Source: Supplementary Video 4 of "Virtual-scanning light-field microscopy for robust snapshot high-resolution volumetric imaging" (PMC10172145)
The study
The authors develop VsLFM, in which a neural network trained on scanning light-field (sLFM) data processes single light-field snapshots before 3D reconstruction. They compare it with ordinary light-field microscopy (LFM, one snapshot) and sLFM (nine shifted camera images per scan).

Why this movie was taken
To compare the methods in tissue that moves. The liver of anaesthetised wild-type male mice (C57BL/6J) was exposed on a coverslip and filmed with a 63×/1.4 NA oil objective. Injected Ly6G/Ly6C antibody (PE-Cyanine7) labels neutrophils; WGA-AF647 labels vessels. Yellow is probably neutrophils and magenta vessels (inferred; no colour key seen). Panels, left to right in the frames seen: LFM, VsLFM, sLFM, each a 3D reconstruction of the same field. The text describes three parts: a wide field with breathing motion; a neutrophil in a vessel, 12 volumes/s; and neutrophils alone. Exact cut points are unknown. Scale bars: 50 µm at the start, 10 µm at the end. Printed clock: 0 s in the first frame, 805 s (play speed ×115) in the last; it probably restarts between parts.

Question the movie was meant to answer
How do neutrophils and vessels appear and move over time, and how do the three panels compare?

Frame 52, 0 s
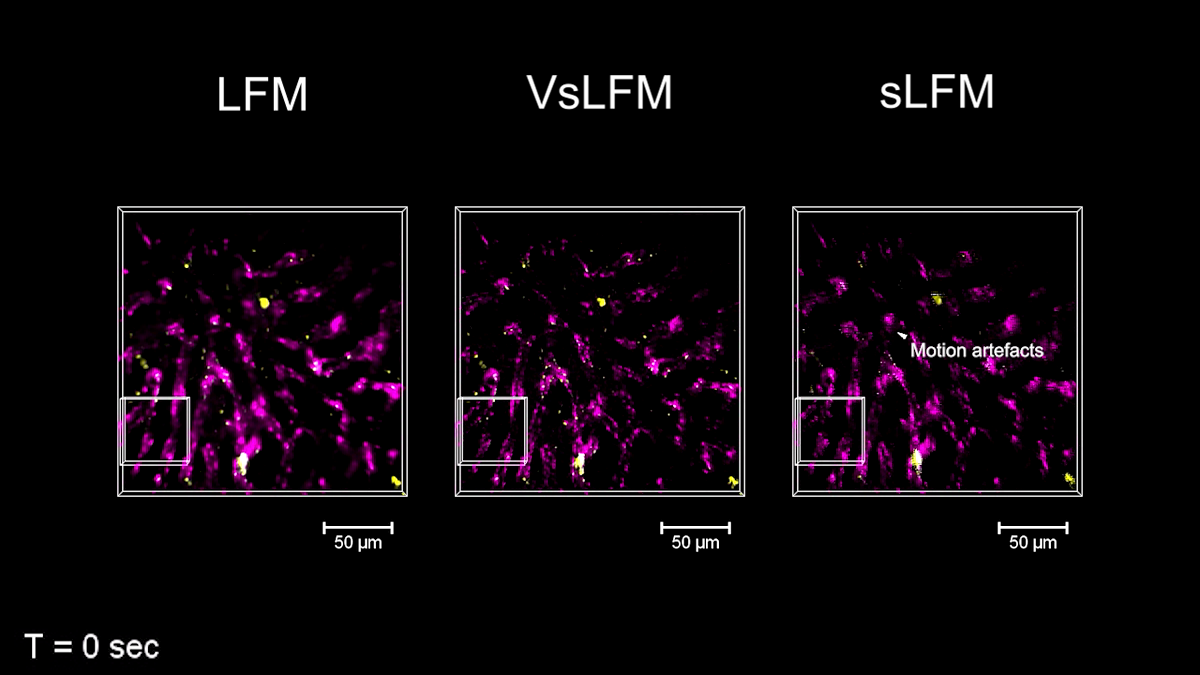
The mouse liver carries blood through sinusoids, narrow leaky capillaries between plates of hepatocytes. WGA binds sugars of the endothelial glycocalyx, so it outlines these channels, while the unlabelled hepatocytes probably fill the dark gaps. Neutrophils, marked by the Ly6G/Ly6C antibody (which can also bind some monocytes), travel in this blood. In other liver imaging they slow, lodge or crawl in sinusoids, whose bore is close to or below their own width (4–5 µm on average in one intravital study of mice, PMC3932198). Breathing and heartbeat also shift the whole organ, so the experiment tests whether cell behaviour can be separated from tissue motion.

At 0 s the sinusoids form elongated, partly branching segments; their breaks probably reflect patchy lectin binding and vessels leaving the imaged depth. Labelled leukocytes are sparse: one compact body about 8 µm across fits a rounded neutrophil, another of similar size lies at the edge of the volume, and a larger elongated one, about 7 by 16 µm, overlaps the vessel label, as expected for a cell or pair of cells held inside a sinusoid. The many smaller puncta are too small for whole cells and may be debris or antibody taken up by scavenger cells.

The tissue is probably already moving, since sLFM, which combines nine successive images, breaks the same cells and vessels into stripes that the authors mark as motion artefacts, while the single-snapshot views keep them whole, with VsLFM sharper than LFM. One frame cannot show whether any neutrophil is migrating.

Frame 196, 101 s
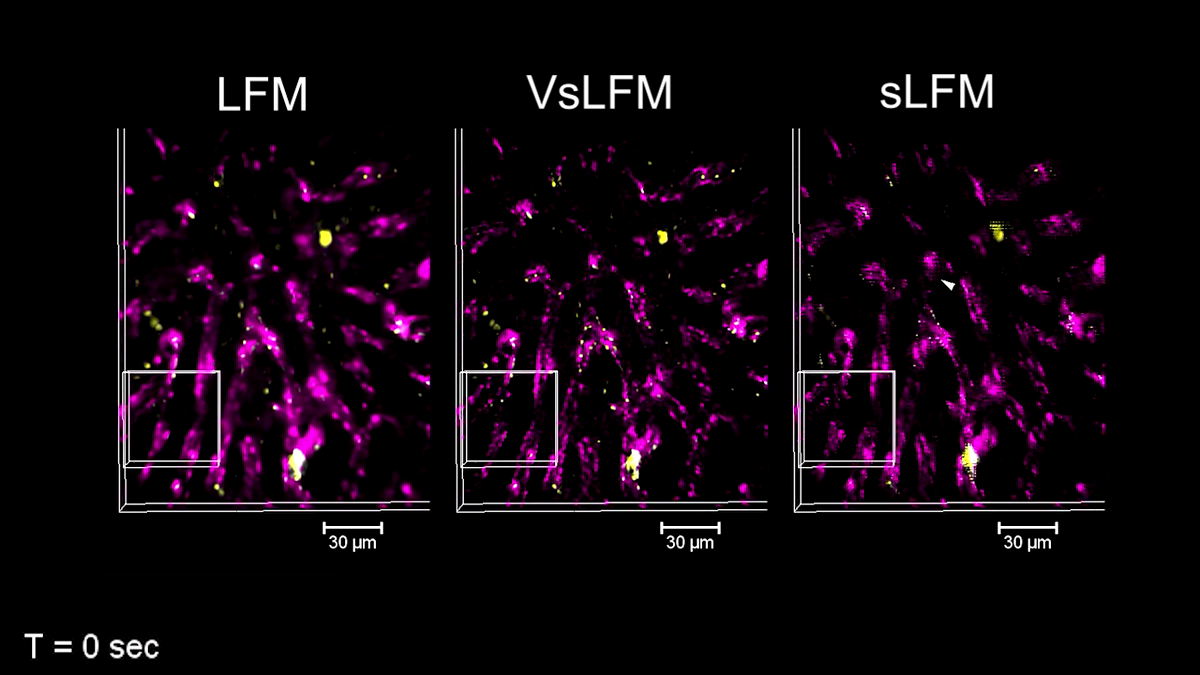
The liver does not change here: the printed clock still reads 0 s, so the turning and enlargement are one frozen instant seen from new angles. No neutrophil has migrated and no blood has visibly flowed, and the shifts of cells across the view are not breathing.

The changed viewpoint does say something about where the cells sit. The elongated leukocyte body stays overlapped with the WGA-labelled vessel as the volume tilts, which fits a cell lodged in or pressed against a sinusoid. The tilt is modest, though, and signal leaking between the two labels could also add to the overlap. The rounded leukocyte stays compact and mostly free of vessel label; it may still be intravascular, in a stretch where the lectin stained weakly.

Enlarged, the same rounded cell is intact in LFM and VsLFM but banded in sLFM, consistent with tissue moving during the sLFM scan rather than with a fragmented cell.

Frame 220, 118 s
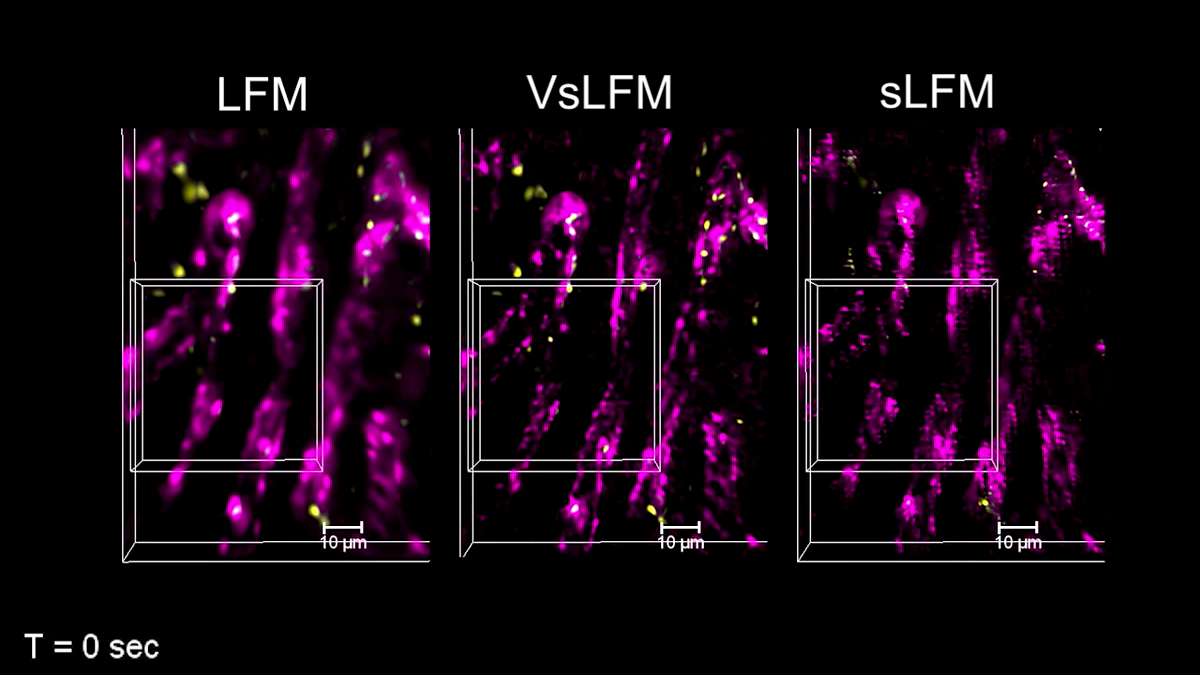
The liver is still held at one instant, with the clock at 0 s, so the growing vessels and departing leukocytes are only a closer view of one group of sinusoids. No cell has moved.

At this scale the sinusoids begin to look like tubes. In VsLFM several carry WGA as two roughly parallel beaded rows with a darker lumen between, as expected for lectin on the endothelial surface, and they are about 7–10 µm wide, a tight fit for a neutrophil. LFM blurs most rows together, while sLFM bands them, so motion probably affected this region too. The unlabelled gaps, roughly 10–20 µm, fit hepatocyte plates. A ringed WGA body above the box may be a sinusoid bending through the depth, or a macrophage holding lectin.

The boxed sinusoids hold no whole-cell Ly6G/Ly6C body, only small puncta, some on vessel walls. The box was probably chosen for a neutrophil that enters later.

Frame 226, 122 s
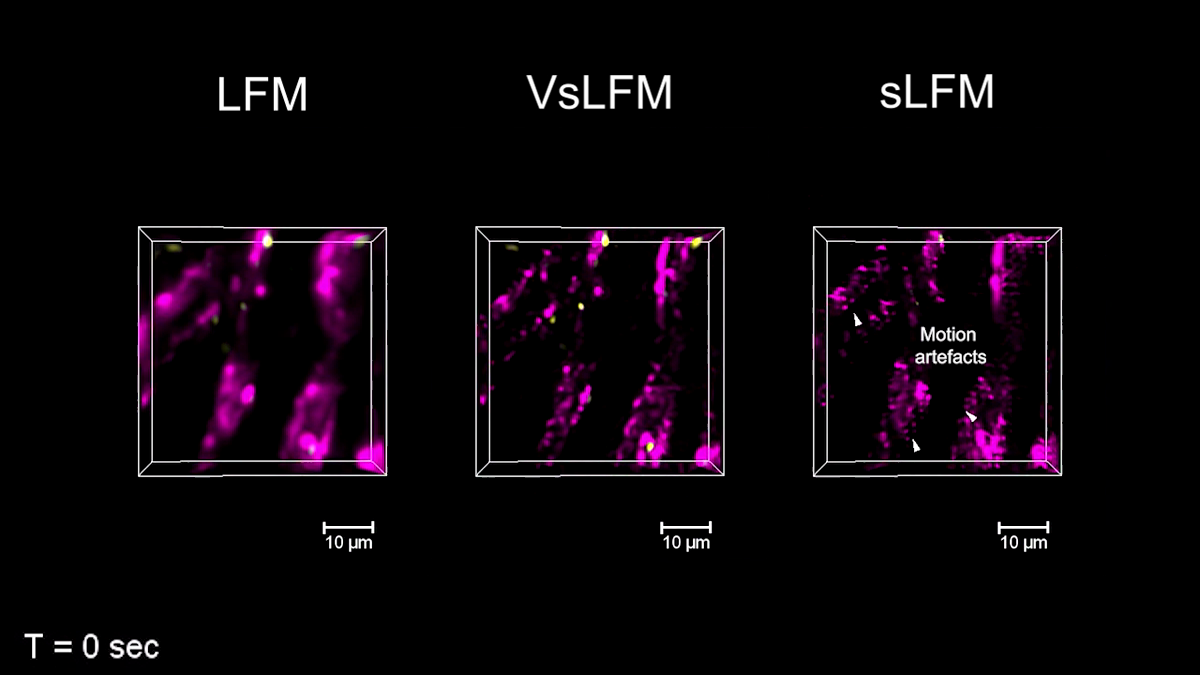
The liver is still held at the 0 s instant, so no leukocyte or blood has moved; the view has only closed in on the boxed group of sinusoids, about 50 µm across.

Inside the box the authors again mark motion artefacts, which supports the earlier reading that the tissue was moving. Their arrowheads point to banded WGA signal on several separate sinusoids, and a disturbance shared by neighbouring vessels fits the whole tissue shifting, probably with breathing or heartbeat, better than individual endothelial cells moving or breaking apart. The endothelium is therefore probably more continuous than sLFM suggests, though some of the fine beading in VsLFM could also come from patchy lectin or the reconstruction.

A Ly6G/Ly6C punctum about 2 µm across sits in the wider lower sinusoid in VsLFM and overlaps WGA in LFM, but is not evident in sLFM, probably because motion dispersed its signal. It is too small for a whole neutrophil. The sinusoids still hold no whole labelled cell.

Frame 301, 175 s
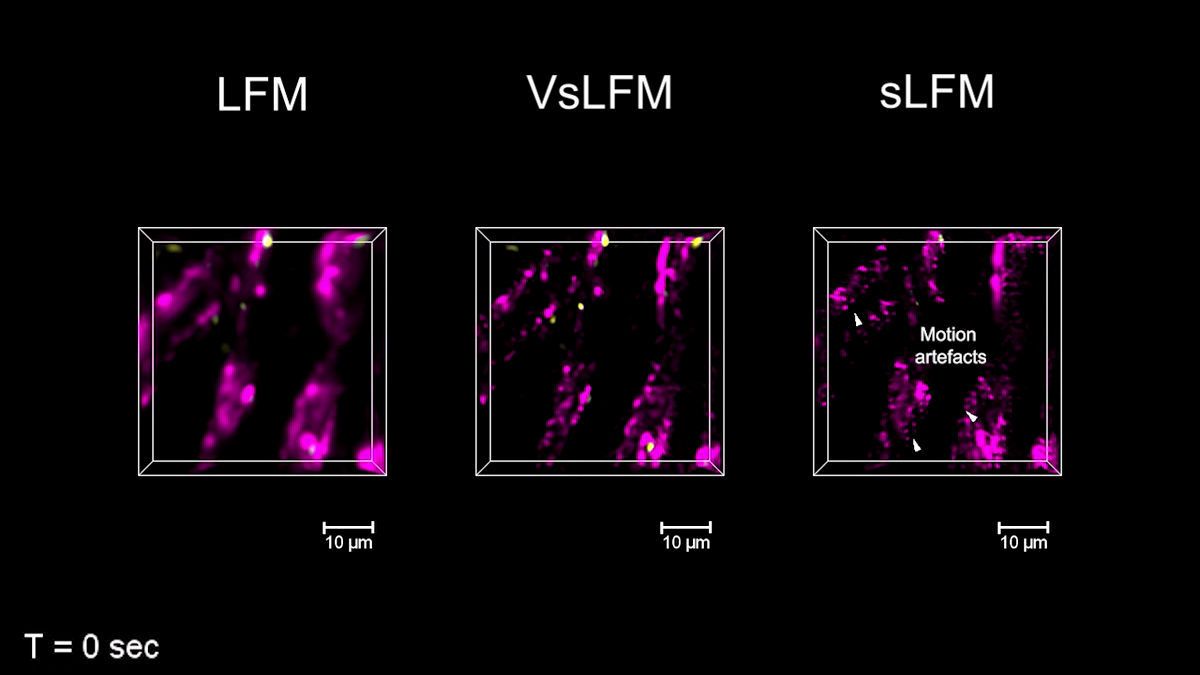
The liver is still held at the 0 s instant: the volume is rocked one way and then the other, and each return to face-on restores the same sinusoids and puncta. No neutrophil has entered, and no blood flow or breathing can be read from these shifts.

The rocking does add depth information. The two right-hand sinusoids look broader from one side and narrower from the other, most clearly in LFM and VsLFM, so their WGA signal extends obliquely through the tissue. That fits endothelium wrapping a channel that has thickness, although poorer depth resolution could stretch it too. The small Ly6G/Ly6C punctum stays with the lower sinusoid from both sides, which supports a position in or on that vessel rather than chance overlap at another depth. It is probably antibody-bearing debris or material taken up by a sinusoidal cell, but label leakage remains possible.

The sLFM banding persists from every angle, so viewpoint does not cause it; tissue motion during the scan remains the likely explanation.

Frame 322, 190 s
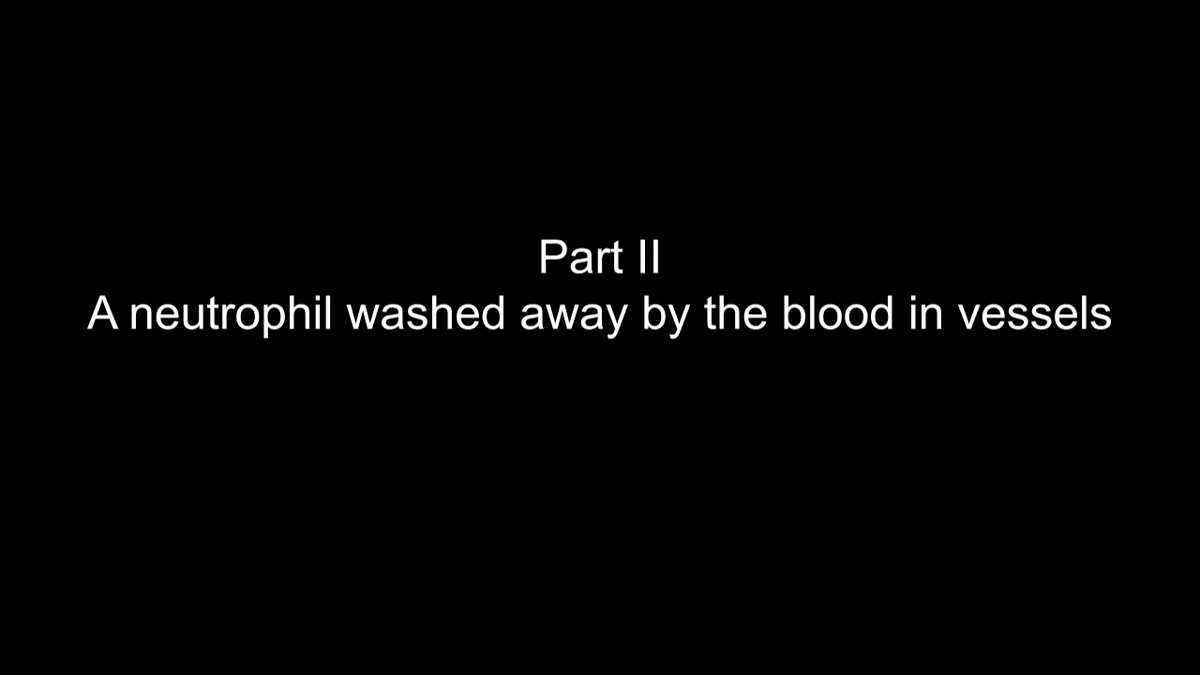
The liver is out of view behind a title card, so no cell or vessel behaviour can be read here. The first part showed sinusoids at 0 s only in the frames seen. My guess that its box was chosen for an incoming neutrophil is now unsupported; it more likely served to show motion artefacts.

The card announces a neutrophil "washed away by the blood", which is the authors' reading, not yet something seen. It implies a cell held briefly in a vessel, by adhesion or a tight fit, until blood drag or pressure overcomes that hold. In other liver imaging, sinusoidal blood often moves at roughly 100 µm/s or more, whereas neutrophils crawl at around 10 µm per minute. At 12 volumes/s, a freely carried cell could therefore shift about its own width between volumes. Washing away should appear as an abrupt departure along the lumen while the WGA-labelled walls stay put; breathing would move both together.

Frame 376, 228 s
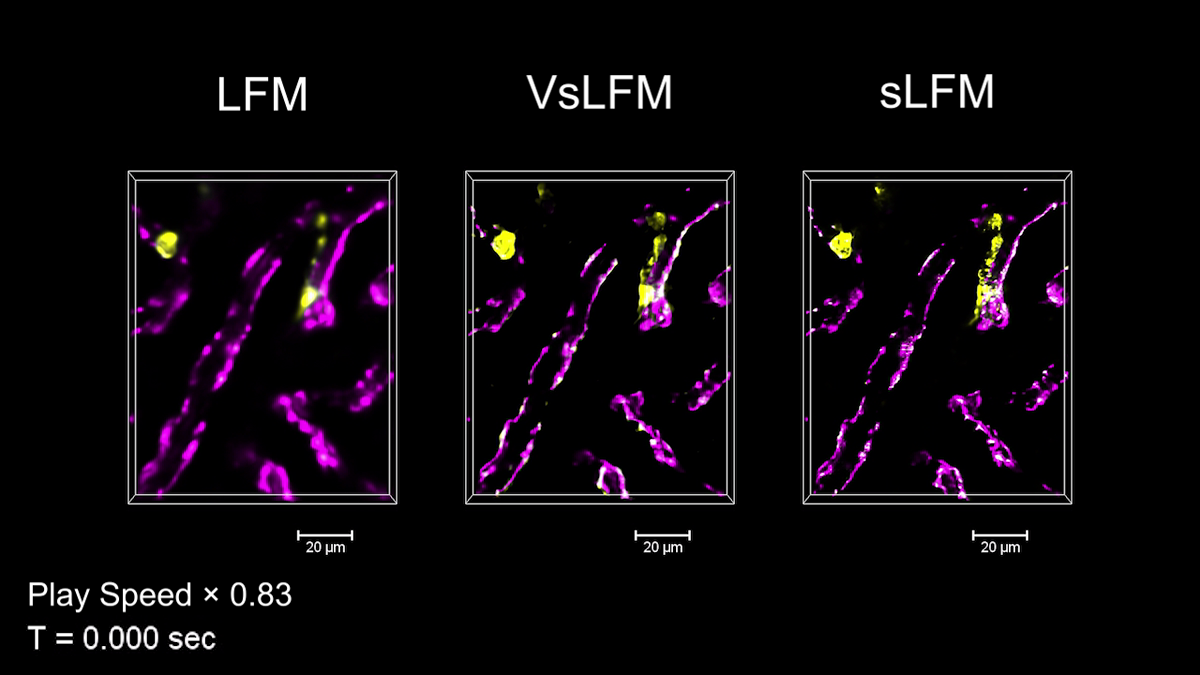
The liver is shown at the start of a new recording, with the clock reset to 0.000 s, so nothing has washed away yet. Playback slightly slower than real time suits a blood-driven event lasting seconds or less.

Two leukocytes or groups differ in shape. One is rounded and about 8 µm across, fitting a neutrophil at rest or loosely lodged. The other signal runs about 35 µm along a WGA-labelled wall, ending at a WGA-rich cluster, perhaps a bend or junction. That is long for one neutrophil: LFM shows a compact body with a punctate tail, whereas VsLFM and sLFM show a fuller strand. It could be a cell trailing membrane, several cells in file, or signal smeared by movement.

The long sinusoid has paired walls 8–10 µm apart in its lower half, drawing in to about 6–7 µm farther up, where a WGA-labelled bulge also projects into the lumen. That is a tight fit for a neutrophil, tightest in the upper half. Vessel banding in sLFM is milder than in Part I, suggesting less tissue motion at this instant. Ly6 spots on the walls may be label leakage or endothelial Ly6C, known in mice.

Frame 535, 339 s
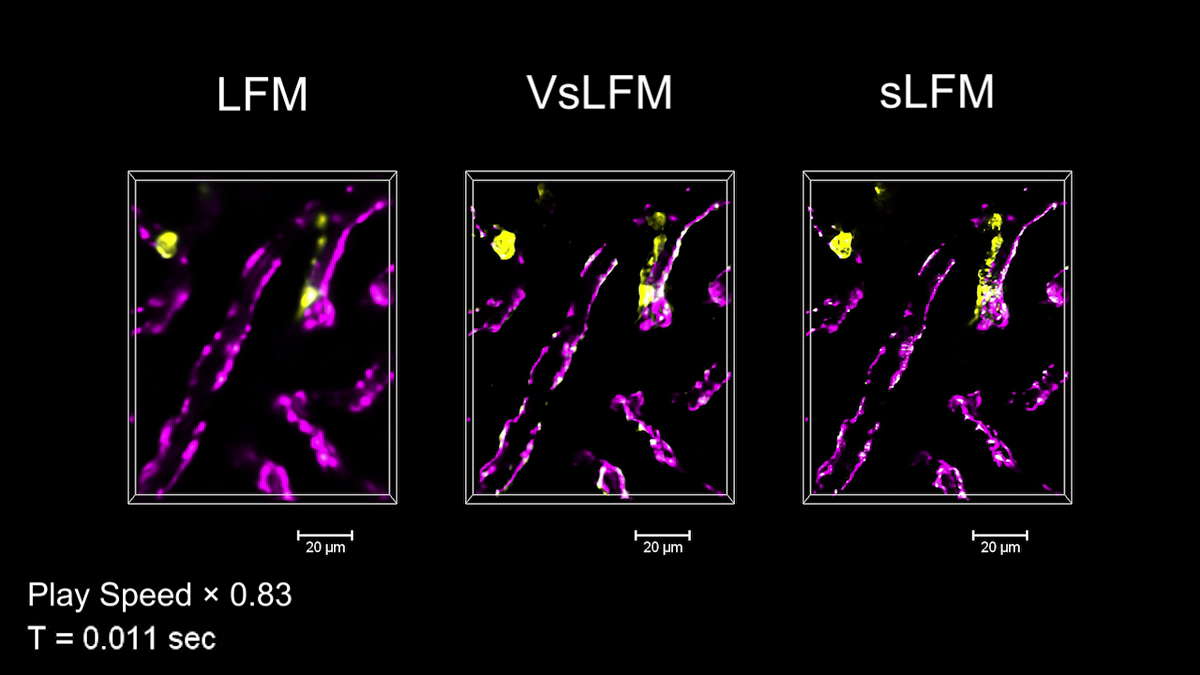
Blood carries a single Ly6G/Ly6C-positive leukocyte, probably a neutrophil, through the long sinusoid in about 1.3 s, with one near-stop on the way. The lumen is empty until about 0.7 s; by 0.80 s a rounded cell about 10 µm wide has entered the lower end. It speeds up from about 120 to 160 µm/s by 1.2 s, creeps only about 3 µm between roughly 1.25 and 1.42 s (13–24 µm/s), then resumes at 90–170 µm/s, far too fast for crawling. It passes the top of the leukocyte strand at about 1.8 s, follows the WGA-labelled wall beyond it and is gone by 2.1 s.

The near-stop comes where the walls draw in to about 7 µm and a WGA-labelled bulge narrows the lumen. By 1.6 s the cell is oval, about 9 by 14 µm, so it probably had to deform to enter the narrower stretch; brief adhesion or pulsing flow could also have slowed it.

The vessel walls, the other rounded cell and the strand stay put, so blood flow rather than breathing moved it; those leukocytes are probably adherent or lodged. sLFM spreads the travelling cell into a checkered trail that appears in the lumen even before the cell does in LFM, at 0.40 s, because its scan mixes later images with earlier ones.

I expected a held cell to detach, but this one arrived already flowing and paused for only a fraction of a second. The clock, back at 0.011 s, indicates a replay.

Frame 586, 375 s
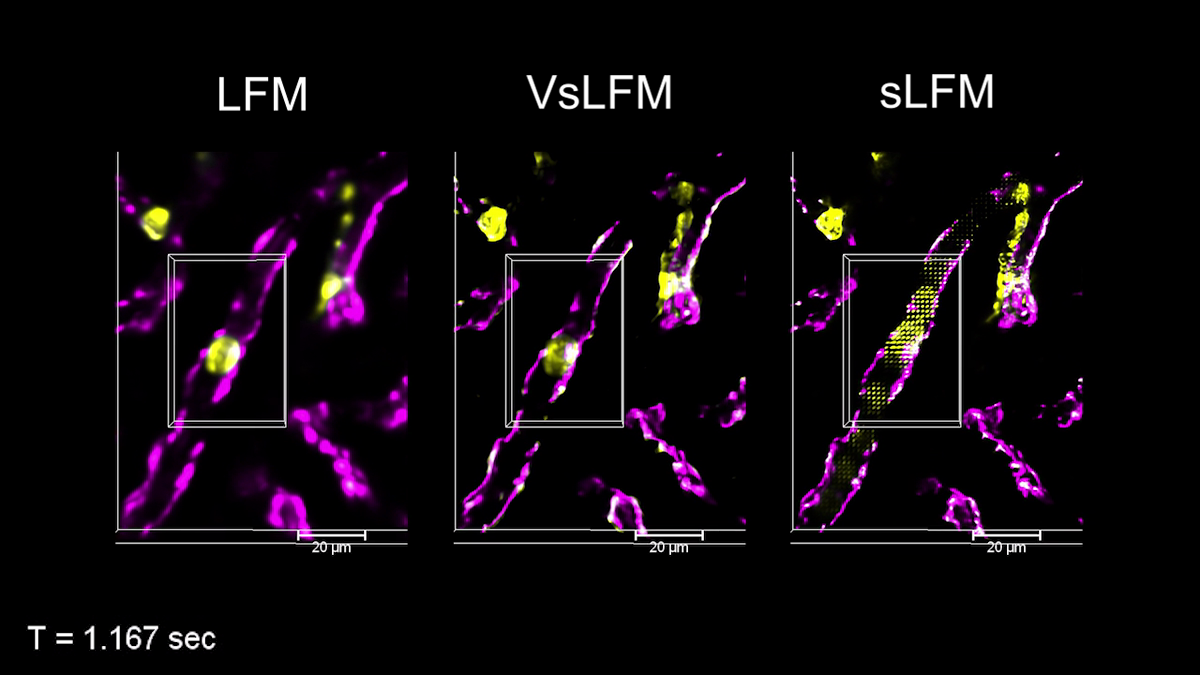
Blood carries the same leukocyte, probably a neutrophil, up the sinusoid again in this replay. The lumen is empty at 0.61 s and the cell enters the lower end by 0.71 s. It is in the lower stretch at 0.91 s, about 23 µm further along by 1.11 s, and another 14 µm or so on by 1.17 s. Its speed rises from about 120 to 160 µm/s along this stretch, so it is still being swept along freely, short of the place where it nearly stopped in the first playthrough. The cell is at most slightly elongated along the lumen (about 10 by 11.5 µm), so the wide lower stretch hardly squeezes it. The WGA-labelled walls and the other leukocytes do not move with it.

The clock then stops at 1.167 s, so the boxed enlargement is a frozen moment, not an arrest. The sLFM trail is clear over about 85 µm, with fainter ends stretching to roughly 100–110 µm. Nine images centred on this instant would cover about 75 µm, including the cell itself, so the bright part mostly fits the scan, while the faint ends remain unexplained. The trail is densest just ahead of the cell, where it lingered in the first playthrough. It therefore records the cell's route, including positions before and after this instant, and not a stretched neutrophil.

